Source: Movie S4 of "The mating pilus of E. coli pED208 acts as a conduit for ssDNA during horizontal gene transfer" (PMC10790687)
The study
The authors mix live donor and recipient Escherichia coli and film them by confocal fluorescence microscopy to study conjugation, the transfer of single-stranded DNA from one bacterium to another, and the part played in it by the conjugative pilus, a thin filament made by the donor.

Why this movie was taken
It is an enlarged view of one region, marked by a yellow arrow, of a larger field (Movie S1). Donors carry the pED208 plasmid and a TraA pilin with an added cysteine, labelled with Alexa Fluor 568 maleimide (red: pili and donor cell bodies). Recipients are dam-deficient MG1655 making SeqA-YFP (green/yellow: diffuse and weak in the cell, concentrated where it binds hemimethylated DNA coming from a donor). Fluorescence appears to be overlaid on a transmitted-light image. Single panel, 21 frames, 264 by 231 pixels, denoised, filmed at 23°C with a 100× objective. No clock or scale bar is visible in the frames seen; frame interval and scale are not given.

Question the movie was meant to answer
How do the labelled donor, its pili and nearby cells behave and interact over time?

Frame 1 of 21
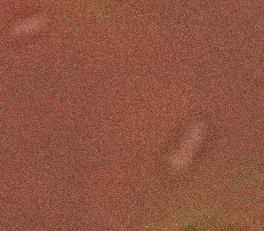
Conjugation in this system depends on a retractable filament. The donor carries pED208, an F-like plasmid whose type IV secretion machinery assembles TraA pilin from the inner membrane into long, thin pili. In F-family systems the same membrane pool of pilin serves repeated cycles of extension and retraction [PMC10939261], which probably explains why maleimide-labelled TraA marks donor bodies as well as filaments. The plasmid passes as one methylated strand. Because the recipient lacks Dam, the complementary strand it makes stays unmethylated, so SeqA-YFP binds the lasting hemimethylated duplex and gathers into a focus. The experiment can therefore ask whether a pilus reaches another cell, whether it pulls the two together, and whether DNA arrives with or without tight wall-to-wall contact.

At the start, two rod-shaped bacteria lie about four cell lengths apart in open medium, with no visible contact. Both are faint and poorly defined, and neither has a TraA signal above its surroundings, so I cannot yet say which, if either, is a donor. No pilus is resolved, though one out of focus could be hidden. Weak, diffuse SeqA-YFP haze beyond the nearer rod comes from an out-of-focus recipient mostly outside this view; a blurred cell cannot show whether it holds a focus, so transfer can be neither seen nor excluded yet.

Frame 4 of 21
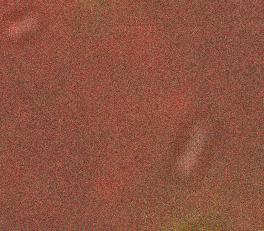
Neither rod behaves like a labelled donor so far. The far cell sits in a broad TraA glow, but its body is no brighter than the medium around it; the glow fits a strongly labelled donor that lies blurred just outside this view in the wider field. Donors there carry intense label over the whole body, even when out of focus. The nearer rod is also only a transmitted-light outline, so both identities stay open.

Two soft TraA patches appear near the nearer rod in frame 3 and become a little more compact in frame 4: one just beyond its upper pole, the other more than a cell length to the side of its lower pole. They could be blurred pili, clumps of pilus or an out-of-focus donor, and no filament links either patch to a cell.

The two rods shift only slightly, if anything apart, which is probably drift or Brownian jostling and gives no sign of a retracting pilus pulling them together. SeqA-YFP stays diffuse, so there is still no evidence of DNA transfer.

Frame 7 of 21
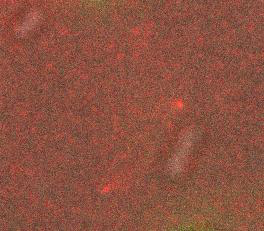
TraA-labelled pilus material near the cells is now coming into focus. The soft patch off the nearer rod's upper pole tightens steadily into a bright focus, nearly four times stronger than in frame 4, and the one to the side of its lower pole sharpens as well, trailing a faint streak back toward the rod. In the wider field, glare around donors shrinks and transmitted-light contrast of stationary cells begins to fall over the same frames, so the focal plane is shifting through the whole sample. That explains the sharpening better than new pilus assembly, which should begin at a donor envelope. The many weak specks across the medium are grain that covers the entire field, so they are not pilus fragments.

The nearer rod swivels and shifts by about a fifth of its length while the two foci hold position, which suggests free Brownian wobble with no firm tether to them. No continuous filament joins a focus to either cell.

SeqA-YFP remains diffuse, with no sign of transferred DNA.

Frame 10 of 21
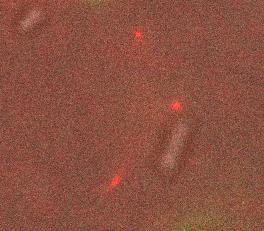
The TraA-labelled structure beside the nearer rod is probably a sloping pilus or small bundle that the focal plane is travelling along. Its label spreads into a short streak, the bright part shifts from the outer end toward the rod, and by frame 10 the visible section lies more steeply, with a faint tail pointing up past the rod. Cells fixed in the wider field lose their transmitted-light contrast together over these frames, so the focus is still moving; a curved filament cut at successive depths would show just this inward slide and turn. Bending could add to it. Retraction is not needed, and no donor envelope is visible at the end of the tail to power it.

The nearer rod swivels and shifts, narrowing its gaps to this streak and to the focus off its upper pole. No continuous pilus bridges either gap, so Brownian motion remains sufficient.

A third TraA focus sharpens between the rods, so pilus material surrounds this spot on three sides. SeqA-YFP remains diffuse here, with no sign of transfer.

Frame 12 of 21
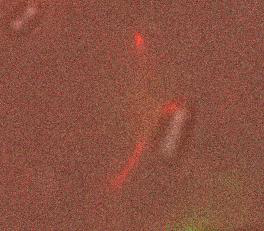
The three TraA structures now look like pilus arms that slope toward one hidden centre. The streak beside the nearer rod lengthens over frames 11 and 12 into a gently curved filament longer than that rod. The upper focus stretches and gains a faint tail, and the focus at the nearer rod elongates inward. All three point roughly toward a faint central haze in which TraA and SeqA-YFP signal is rising. This revises my view of them as separate fragments. Surface-bound cells in the wider field pass through their own focus at about frame 12, so the imaging plane is taking in more of each slope and the lengthening need not be new assembly. The SeqA-YFP makes the hidden centre more likely a recipient than a donor; donors in the same field blaze with TraA even when blurred, and nothing that bright lies here.

The nearer rod moves almost half its length along its own axis until its upper pole meets or overlaps the TraA focus in projection. That could be pilus contact, but the focus shifts little and no filament is seen shortening, so pulling is not shown. SeqA-YFP forms no compact focus, so DNA transfer remains undetected.

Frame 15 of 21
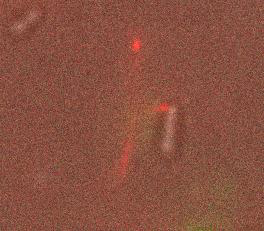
The pilus focus and the nearer rod's upper pole shift in the same direction, which suggests a link but does not prove one. The bright part of the focus slides toward the central haze, mostly by frame 13, and the pole follows by frame 15 while the opposite pole stays almost in place, so the rod swings upright. A tethered or freely rocking cell could do this. The slide itself is small, about a seventh of a cell length, and is what a sloping arm would show as the focal plane moves along it, so it is weak evidence of retraction. Contact is uncertain too: in the wider field, several floating cells show label without an outline beside it, so outlines and label may not have been recorded at the same moment.

The long filament steepens as its inner end swings away from the rod, a sideways movement that focus alone would not give, so the filament bends or drifts. Its bright part shortens, but a faint outer tail persists, so loss of the outer end from focus explains this better than retraction. It now nearly lines up with the upper focus and its tail, through the haze, which fits pili meeting at one cell, or one long filament.

The haze gains diffuse SeqA-YFP signal beside the rod, clearest around frame 14, from a recipient still out of focus. It contains no compact focus, so transfer remains undetected.

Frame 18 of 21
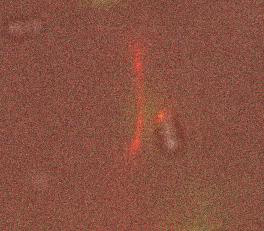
The separate TraA signals now resolve into one long, gently curved structure, about two and a half times the nearer rod's length, with the arm at that rod's pole beside it. By frame 17 the gap between the upper focus and the lower filament is bridged, and it stays bridged in frame 18. The bright segments slide inward as the middle appears, which is what arms sloping to a common, deeper centre show as the focal plane reaches it; neither assembly nor retraction is required.

Diffuse SeqA-YFP flanks the middle of the line and grows, and no broad TraA-labelled body appears there. The central cell is therefore probably a recipient lying against a long pilus or bundle, although a donor could still be deeper.

The nearer rod's pole and its TraA focus stay together as the cell tilts past upright, which supports attachment if outline and label were recorded together. The far rod also swings sideways over these frames with no TraA at its poles, so free rocking alone produces turns of this size. The polar focus gains overlapping SeqA-YFP signal from frame 17 to 18, but the recipient's haze lies right beside it, so this is not evidence of transfer.

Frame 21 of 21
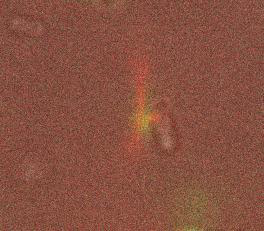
The SeqA-YFP cell at the junction of the pilus arms now comes into view. The weak flanking haze of frame 18 becomes a patch almost three times stronger by frame 21, sitting compactly where the filament passes the nearer rod's TraA focus. Retained hemimethylated plasmid could gather SeqA this way, but focus is the likelier cause. In the wider field, recipients nearer the surface showed the same change from diffuse haze to compact spot as the moving focal plane reached them, and have since blurred again, while this deeper cell is still brightening. Its patch is also broader and weaker than most sharply focused SeqA foci in the field, so it cannot yet be called a focus of transferred DNA.

The polar TraA focus joins the long filament in projection at frame 19, and afterward only SeqA-YFP signal fills what little gap remains. All three arms therefore meet at or beside this recipient. The rod edges inward slightly, which fits attachment or Brownian drift. The filament's ends blur as its visible length falls, so passing out of focus explains this better than retraction.

The SeqA-YFP overlap on the polar focus persists and is strongest in frame 21, but the neighbouring recipient's glare spreads over it, so it does not mark a separate SeqA focus.

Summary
In F-like conjugation, a donor extends TraA pili, binds another cell and can retract the pilus to pull it in. It then passes single-stranded DNA, which a Dam-deficient recipient converts into a hemimethylated duplex that holds SeqA-YFP. The main change from frame to frame here is depth: in the wider field, surface-bound cells stay in place yet all pass through focus around frame 12, so the focal plane sweeps through the sample. Frames 1–4 show two separated rods and two blurred TraA patches. By frame 10 three TraA foci are sharp, by frame 12 they extend as arms toward a central haze, and in frames 17–18 two arms form one long, curved line. In frames 20–21 a SeqA-YFP cell brightens where the third arm joins it. Converging arms, falling visible length and brightening SeqA-YFP are all expected as the focus descends a branched structure sloping toward a deeper recipient. Some motion is real: the nearer rod rocks through about 45 degrees and its centre shifts inward by about half a cell length, the far rod turns in place, and the lower filament bends.

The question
The movie answers this partly. It shows long TraA pili or bundles meeting at a SeqA-YFP-bearing cell, probably a recipient, with another arm ending at or near the nearer rod's pole. It does not show extension, retraction or pulling, because apparent movement along the arms follows the focus and no filament is followed as it shortens. The rod's pole and the TraA focus shift together in frames 12–18, which suggests attachment, but the far rod rocks as much without visible pili. No labelled donor body is found at the junction, so the movie does not show which cell made the pili. SeqA-YFP is still brightening at the last frame and stays broad, while other recipients in the wider field show the same diffuse-to-compact change as they come into focus. DNA transfer is not shown.

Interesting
The nearer rod has an outline but neither clear TraA label nor SeqA-YFP, while the SeqA-YFP cell half a length away has label but no clear outline. Both appear to lie at a similar depth, and elsewhere in the wider field floating cells show the same mismatch. They may be one recipient that moved between separate transmitted-light and fluorescence exposures. Confidence is moderate. Simultaneous imaging of both signals, or a membrane dye, would settle it, and would show whether the apparent pole attachment is real.

Three TraA arms meet at one SeqA-YFP cell without a visible donor body. They may be several pili gathered on a recipient, one bundle folded there, or pili shed from a donor. Other authors have proposed that some F-pili hold cells together without an active secretion channel [PMC10076315]. Confidence is moderate for the junction, low for its cause. Fast three-dimensional imaging would trace each arm to its origin, and retraction-defective pili would show whether gathering needs pulling.

Transfer between separated cells through an extended F pilus has been reported, though as a rare event [PMC10939261]. This recipient would be a candidate only if a donor were traced at the far end of an arm. Following its SeqA-YFP at a fixed depth, before and after contact, would separate transfer from focus.

